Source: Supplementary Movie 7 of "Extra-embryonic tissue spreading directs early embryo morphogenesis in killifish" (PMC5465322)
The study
The authors film live embryos of the annual killifish Austrolebias nigripinnis around epiboly, when cell layers spread over the egg. They study two layers: the enveloping layer (EVL), an outer epithelium of large, flat, polygonal cells, and the deep cell layer (DCL), smaller, sparsely spaced embryonic cells lying beneath it. They ask how the two layers relate.

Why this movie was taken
It is one of several close-up recordings of local events that occur in the EVL, here without experimental manipulation of it. The embryo expresses lifeact-GFP, which labels F-actin, in both layers. Each frame is a confocal z-stack maximum projection seen from the animal pole, with an inverted look-up table, so darker means more signal. It is a single panel, centred on three EVL cells. The black arrows are not explained in the caption. Frames are 10 min apart, played at 50 min per second; no clock is printed and the stage is not stated. Scale bar 30 µm.

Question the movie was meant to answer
What do the EVL cells do over time, and do the shape and movement of the DCL cells beneath them change or stay the same?

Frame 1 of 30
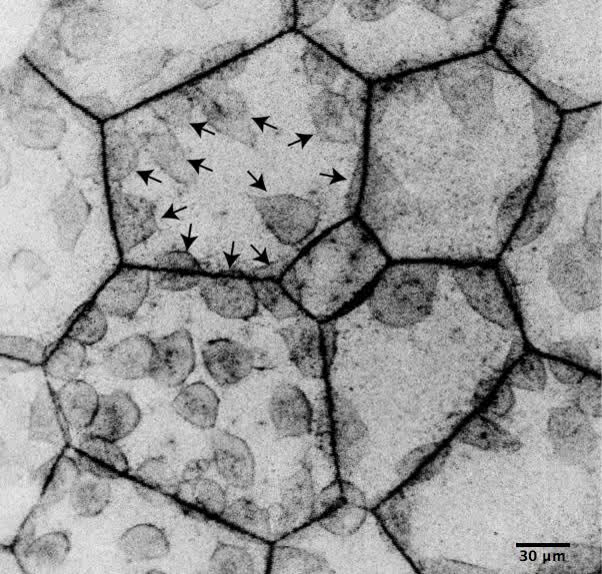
The embryo's surface is an epithelium: large EVL cells seal it as a continuous sheet, joined at cell–cell borders where lifeact-GFP reports dense, nearly straight belts of junctional F-actin. In epithelia generally, such belts work with myosin to carry tension, and their balance sets each cell's polygonal outline. Beneath lie the DCL cells, which will build the embryo proper. They are separate, roughly 30 µm across against well over 100 µm for a large EVL cell, and show only weaker cortical actin. The projection flattens both layers together, so deep outlines inside a polygon belong to cells under it. The movie asks whether DCL cells adjust when the EVL cells above them change.

At the start, the EVL is intact, with no gap at its junctions. One EVL cell is far smaller than its neighbours, wedged between them, with patchy cortical actin and one thickened border. It may be the product of an unequal division or a cell losing apical area; one frame cannot decide. The arrows appear to mark deep cells under one large neighbour, several broad and angular, whereas those under the adjacent EVL cell are rounder and more numerous. Many deep cells sit along EVL borders, probably because these offer better adhesion or a stiffer substrate, though their movement is not yet visible.

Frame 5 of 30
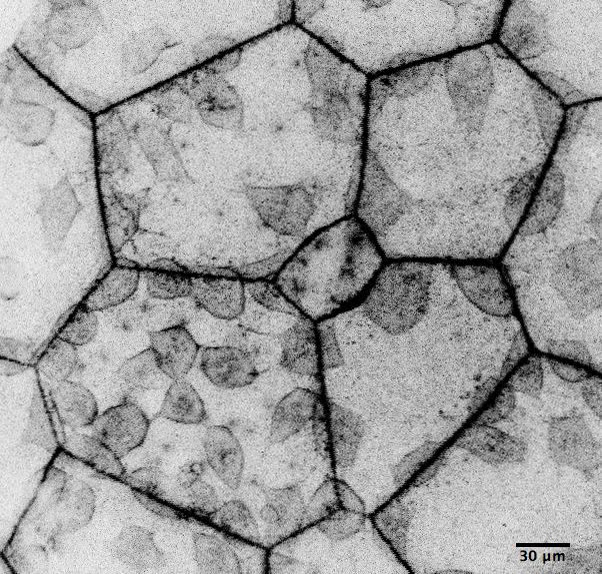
The two layers are behaving differently over these 40 minutes: the EVL keeps its arrangement while DCL cells move and reshape beneath it. Every EVL junction persists, and the large polygons only widen slowly, by about 4 to 8% in area, probably because the sheet is spreading. The small EVL cell has not shrunk, which gives no support yet to the idea that it is losing apical area. Instead its borders bow outward and its cortical F-actin gathers into coarser patches, probably because its internal pressure or cortical contractility has risen relative to its neighbours. Preparation for division or early extrusion could also begin this way.

Under the crowded EVL cell, deep cells shift by up to about a cell radius, and three that were apart now touch at pointed corners, suggesting adhesive contact. Under the marked neighbour, the triangular deep cell stays nearly in place, while one beside the border draws in and shows thin strands, either protrusions or retraction fibres. Most border-associated deep cells remain there, consistent with preferential adhesion but not proof of it.

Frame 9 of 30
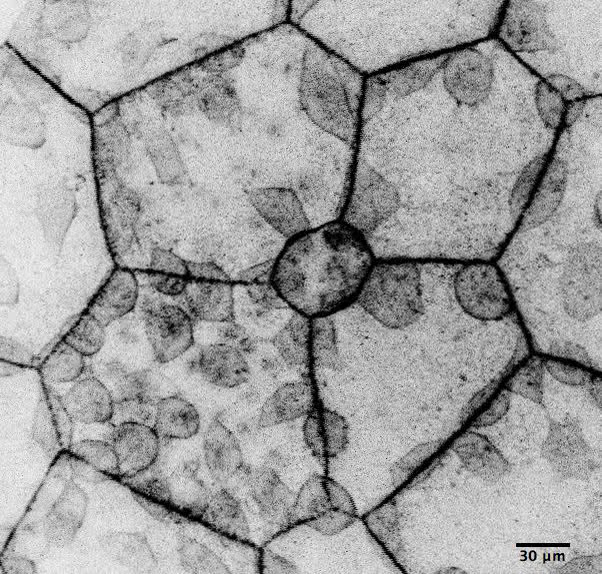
The small EVL cell has rounded up and drawn in slightly. Its pointed corners smooth out over about 30 minutes until it is nearly circular, roughly 50 µm across and about a tenth smaller in area, while its surface F-actin becomes denser. The thickened border thins, leaving a more even F-actin rim and a dense patch on the opposite side. Probably actomyosin tension rises around its whole circumference and outcompetes the junctions pulling at its corners. The attached EVL borders shift with it, so the sheet stays sealed. A contraction pulse, mitotic rounding or the start of extrusion all remain possible; no furrow or closing ring is visible.

In the last 10 minutes the crowded EVL cell next to it starts to contract as well. It loses nearly a tenth of its area, its shared corners move in by 4 to 5 µm and its surface F-actin rises.

The DCL remains dynamic. The three-cell contact proves transient: the lowest cell detaches within 10 minutes and then meets a different, rounder cell. A tapered deep cell under another large EVL cell also rounds, while another slips partly beneath an EVL border. The triangular cell narrows beside the rounding EVL cell, but such changes occur at a distance too, so they do not show a response to it.

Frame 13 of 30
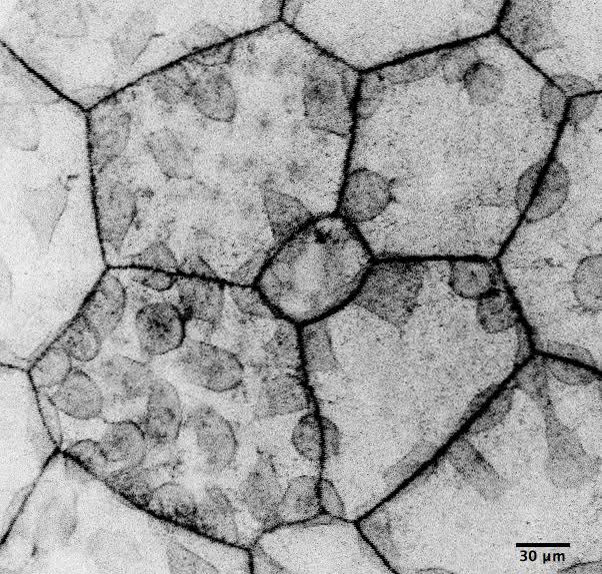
The crowded EVL cell goes through a contraction pulse. It shrinks for another 20 minutes, to about 14% below its size before the pulse, while its surface F-actin rises and F-actin spikes fringe the inside of its borders, so actomyosin contraction of its apical cortex is likely. Over the last 20 minutes it regains more than half of the lost area.

The small EVL cell reverses its rounding at the same time. The corners it shares with the crowded cell are drawn 7 to 8 µm toward that cell, and it elongates to about 67 by 49 µm, gains about a quarter in area and sharpens its corners. Its F-actin becomes paler apart from a shrinking apical patch. Probably its own contractility relaxes while the crowded cell's contraction pulls it open. With no constriction and no furrow, its rounding now looks more like a weaker pulse than extrusion or division.

In the DCL, two divisions are very probable. A round cell of about 32 µm beneath the lower-right EVL neighbour is replaced within 10 minutes by two touching cells of about 22 µm, with F-actin foci at their contact. In the same 10 minutes a round cell near the upper border of the upper-right EVL cell notches at a dense F-actin focus, then becomes two cells. Other deep cells round up too, including the angular one beside the small EVL cell, both near the pulse and far from it.

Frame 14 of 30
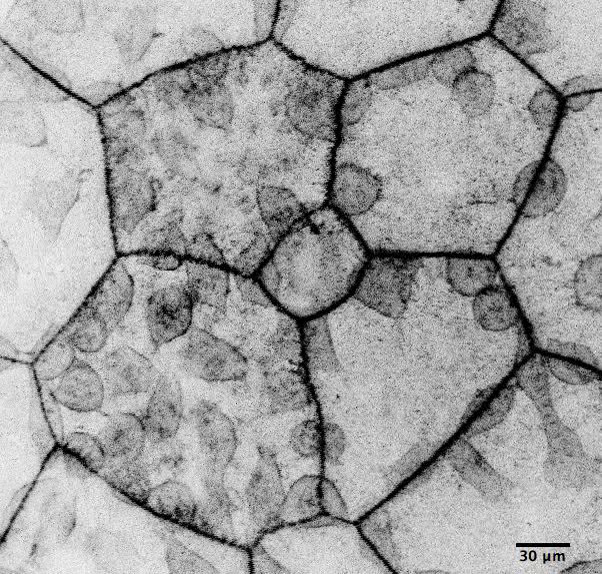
The large EVL cell that borders both the crowded and the small one contracts, losing roughly a fifth of its area in 10 minutes. Its corners move inward by about 5 to 10 µm, while the far junctions of the crowded and lower-right cells stay put and those of the upper-right neighbour follow by only 3 to 4 µm, ruling out drift. F-actin rises across its surface and its right-hand border thickens and turns jagged, so an actomyosin contraction of the apical cortex is likely, with the wavy borders probably buckling as the cell shrinks. Neighbours remain attached and give way: the crowded EVL cell, still recovering from its own pulse, widens toward it, and the small cell broadens toward it, losing part of its elongation. This suggests that neighbour forces shape both.

Deep cells follow: those along the contracting cell's borders shift inward with them, including the round cell across its right border. Under the crowded cell, a round deep cell and the oval one below it become pointed. At the far corner of the upper-right EVL cell, a round deep cell straddling the three-way junction gives way to two smaller cells, very probably a division. Shared displacement suggests adhesion to the EVL, though deep cells also reshaped earlier without such contraction.

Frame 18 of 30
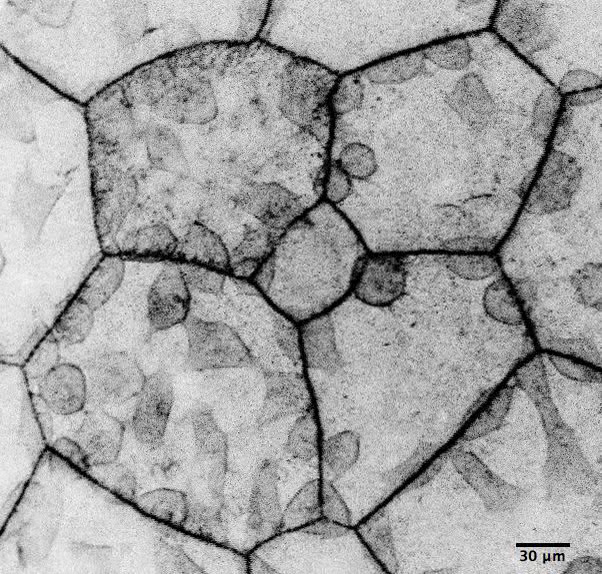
The contraction of the large EVL cell proves to be a reversible pulse. It tightens for another 10 to 20 minutes, with F-actin spikes fringing the inside of its thickened borders, then re-expands over the last 20. Its left corners move back out by 6 to 8 µm, its upper edge bows outward and its jagged borders smooth as surface F-actin thins. Probably cortical actomyosin disassembles and neighbours' tension helps pull the cell open; recovery is still partial. The small EVL cell loses its apical F-actin patch and stays angular, neither dividing nor shrinking.

Deep cells along the relaxing cell's left border move out with it, strengthening the case for adhesion. Meanwhile the round deep cell across its right border becomes two-lobed, then two touching cells of about 20 µm: very probably a division, so its rounding was mitotic. The deep cell beside the small EVL cell now rounds up too, perhaps for the same reason, but another round cell turns angular undivided. The earlier daughters separate and flatten along EVL borders.

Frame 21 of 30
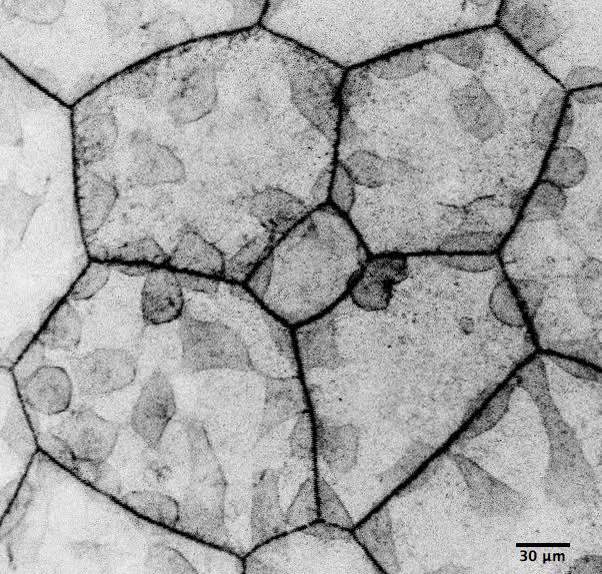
The large EVL cell finishes its recovery, gaining about 15% in area in 30 minutes and returning to its size before the pulse as its left and upper corners move out by another 5 to 8 µm. Surface F-actin thins further and the jagged borders smooth, consistent with contractile cortex disassembling while neighbours pull. Short spikes persist along its left border. The crowded EVL cell's outer corners move the same way by about 6 µm with almost no change in its area, so it is carried along through shared junctions, though general spreading of the sheet may add to this. The small EVL cell stays angular and intact.

Deep cells along these moving borders travel with them, supporting adhesion, while others reshape independently. Across the far border of the upper-right EVL cell, the deep cell that had rounded and then turned angular gives way within 10 minutes to two, soon rounded and about 22 µm across: very probably a division. The earlier daughters become pointed or flatten. Beside the small EVL cell, the rounded deep cell stays round for 20 minutes, then abruptly notches with dense F-actin, probably an early, one-sided cleavage furrow, though its ragged edge could also mean blebbing or fragmentation.

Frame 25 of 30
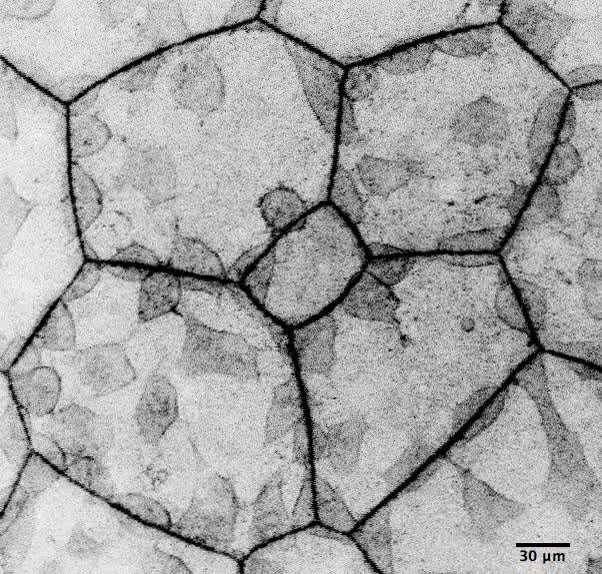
The large EVL cell has finished its pulse and now only widens slowly. It gains about 3% in area in 40 minutes, its left and upper corners moving out by 1 to 3 µm, much like the upper-right and lower-right EVL cells, so this is probably the sheet's general spreading. Surface F-actin fades further and the spikes inside its left border largely disappear, so little excess contractile cortex probably remains. Deep cells along that border move with it and flatten against it. The small EVL cell stays angular and intact, so its earlier rounding led neither to division nor extrusion.

The notched deep cell beside it was dividing, not fragmenting: within 10 minutes it becomes two lobes separated by dense F-actin. That F-actin narrows to a line between wedge-shaped daughters, which spread along the EVL borders, one with a ragged, F-actin-rich edge that is probably protrusive.

Across the small cell's opposite border, a broad deep cell draws in to a sphere of about 23 µm with a dense, spiky rim, probably entering mitosis, though simple retraction is possible. Under the crowded EVL cell, another rounded cell becomes angular without dividing, so rounding alone does not identify mitosis.

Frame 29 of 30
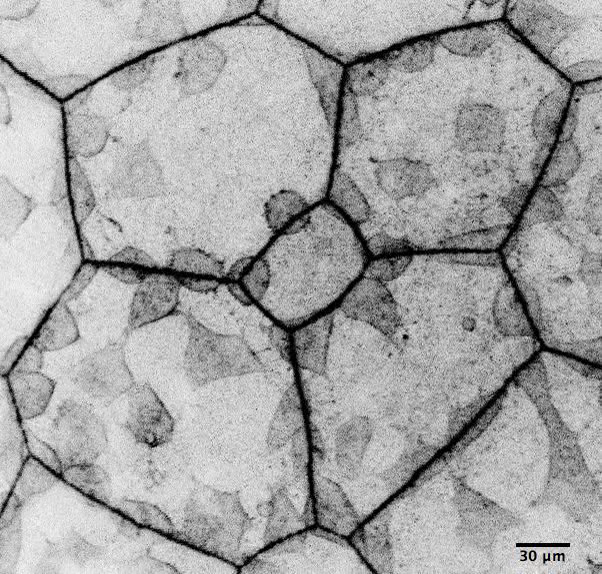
Deep cells keep reshaping while the EVL only spreads slowly, so much of their motility needs no contraction of the EVL cell above. The large EVL cell's left and upper corners creep out by another 1 to 3 µm, and the small EVL cell widens by about 5% in area while keeping its angular outline.

The sphere beside the small EVL cell stays round for 40 minutes without cleaving and slides partly beneath its border; mitosis remains unproven. At that cell's left corner, another deep cell draws in from a wedge to a compact oval with a spiky rim. The wedge-shaped daughter opposite loses its ragged edge, probably having withdrawn its protrusions.

Under the crowded EVL cell, the oval deep cell becomes angular, then extends a speckled tail toward a small particle cluster. Within 10 minutes the tail is gone and dense F-actin caps that end. Retraction is likely; a phagocytic cup is possible, but the cluster is still faintly visible, so uptake is not shown.

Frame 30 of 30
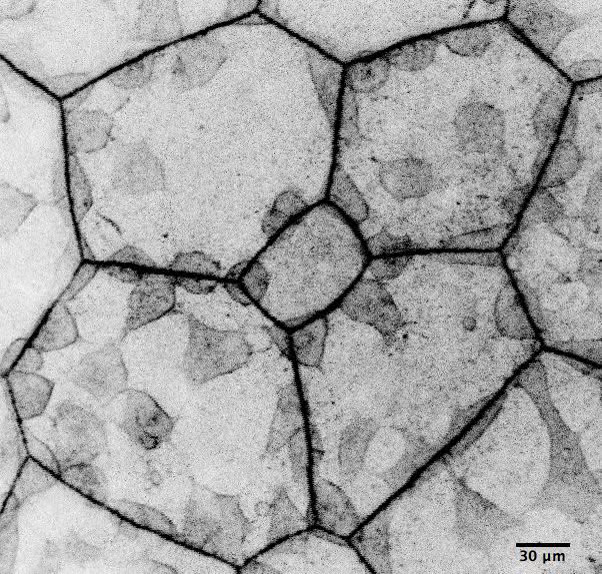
The sphere beside the small EVL cell has divided. It stayed round for about 40 minutes, then within 10 minutes became two touching lobes, each roughly 18 µm across, with an F-actin line between them. This resolves the earlier doubt: its rounding was very probably mitotic. The daughters lie side by side along the EVL border, and little of either now extends beneath the small cell, perhaps because adhesion to that border positions them.

Under the crowded EVL cell, the F-actin cap on the oval deep cell has become a small ring, about 9 µm across, just inside the cell's end. This makes uptake by a phagocytic cup or macropinosome more plausible, but the particle cluster is not seen entering, and a folded, retracting edge could look similar.

The EVL keeps its junctions and outlines. Over the movie, the pulses of the small, crowded and large EVL cells moved their shared borders, and the large cell's pulse carried border-associated deep cells along, but DCL divisions and much of the reshaping continued without matching EVL changes: the layers are mechanically linked, yet DCL behaviour is largely its own.

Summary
The EVL is a sealed, tension-bearing sheet. Actin-rich junctions couple its cells, so one cell's contraction is felt by its neighbours, and beneath it separate DCL cells crawl, round up and divide. Over about 290 minutes no EVL junction visibly broke, and none of the three central EVL cells divided or was extruded. Instead all three contracted and recovered in turn. The small cell rounded and lost about a tenth of its area by 70 minutes, the crowded cell lost about 14% by 110 minutes, and the large cell lost about 27% by 150 minutes. In each, surface F-actin rose with the contraction and faded afterwards.

The large cell lost a fifth of its area in one 10-minute interval, regained its earlier size by 200 minutes and then widened slowly. Neighbours gave way to each pulse: the small cell was drawn first toward the crowded cell, then toward the large one. Under the pulses the EVL spread steadily: the two large cells on the right, which did not visibly pulse, each gained about a third in area, and the crowded and large cells about 14%. Border-associated DCL cells moved with the shifting junctions, while others reshaped independently. At least seven very probable DCL divisions occurred: two near 110 minutes, then near 130, 160–170, 180, 200–210 and 290.

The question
Partly answered. EVL cells keep their neighbours but change shape reversibly: the small cell (frames 5–13), the crowded cell (frames 8–15) and the large cell (frames 13–21) each contract and recover. The DCL cells do not stay the same. Those along the large cell's borders are carried inward at frame 14 and outward by frames 18–21, so the layers are mechanically linked, probably by adhesion. Yet DCL cells also reshape, move and divide when the EVL only spreads slowly (frames 1–5 and 25–30). The movie cannot separate a DCL response to the pulses from ongoing motility, because the three pulses follow one another closely, sampling is every 10 minutes and depth is flattened.

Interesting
1. Three EVL cells that all border one another contract in sequence, with peaks about 40 minutes apart. I am confident of the order, not of its cause. One pulse might trigger the next through shared junctions, as has been proposed for neighbouring pulses in the Drosophila ventral furrow (PMC4445457), but the crowded cell was not stretched beyond its steady spreading before it contracted. Chance or a diffusible signal remain possible. Myosin and calcium imaging at shorter intervals, with laser-induced contraction of one cell, would test it.

2. The EVL cells enlarge unevenly. The small cell gains nearly half its starting area, the right-hand cells a third, and the two cells with the strongest pulses only about 14%. Spreading is expected in epiboly, when the zebrafish EVL enlarges about 2.3-fold by thinning (PMC13139408). Pulses might resist it, or these cells might simply be stiffer. The enlargement is sure; the link to pulsing is weak, from five cells. Volume measurement and junction ablation, with and without myosin inhibition, would separate these.

3. All the DCL divisions seen occur at or close to EVL borders, and daughters often spread along them; none was seen in the middle of the crowded cell despite its many deep cells. Borders may favour adhesion or division, or overlapping outlines may hide central divisions. The association is moderately sure; a causal role is not. Division rates should be compared per border-associated and per central cell, and again after mosaic loss of cadherin in the EVL.

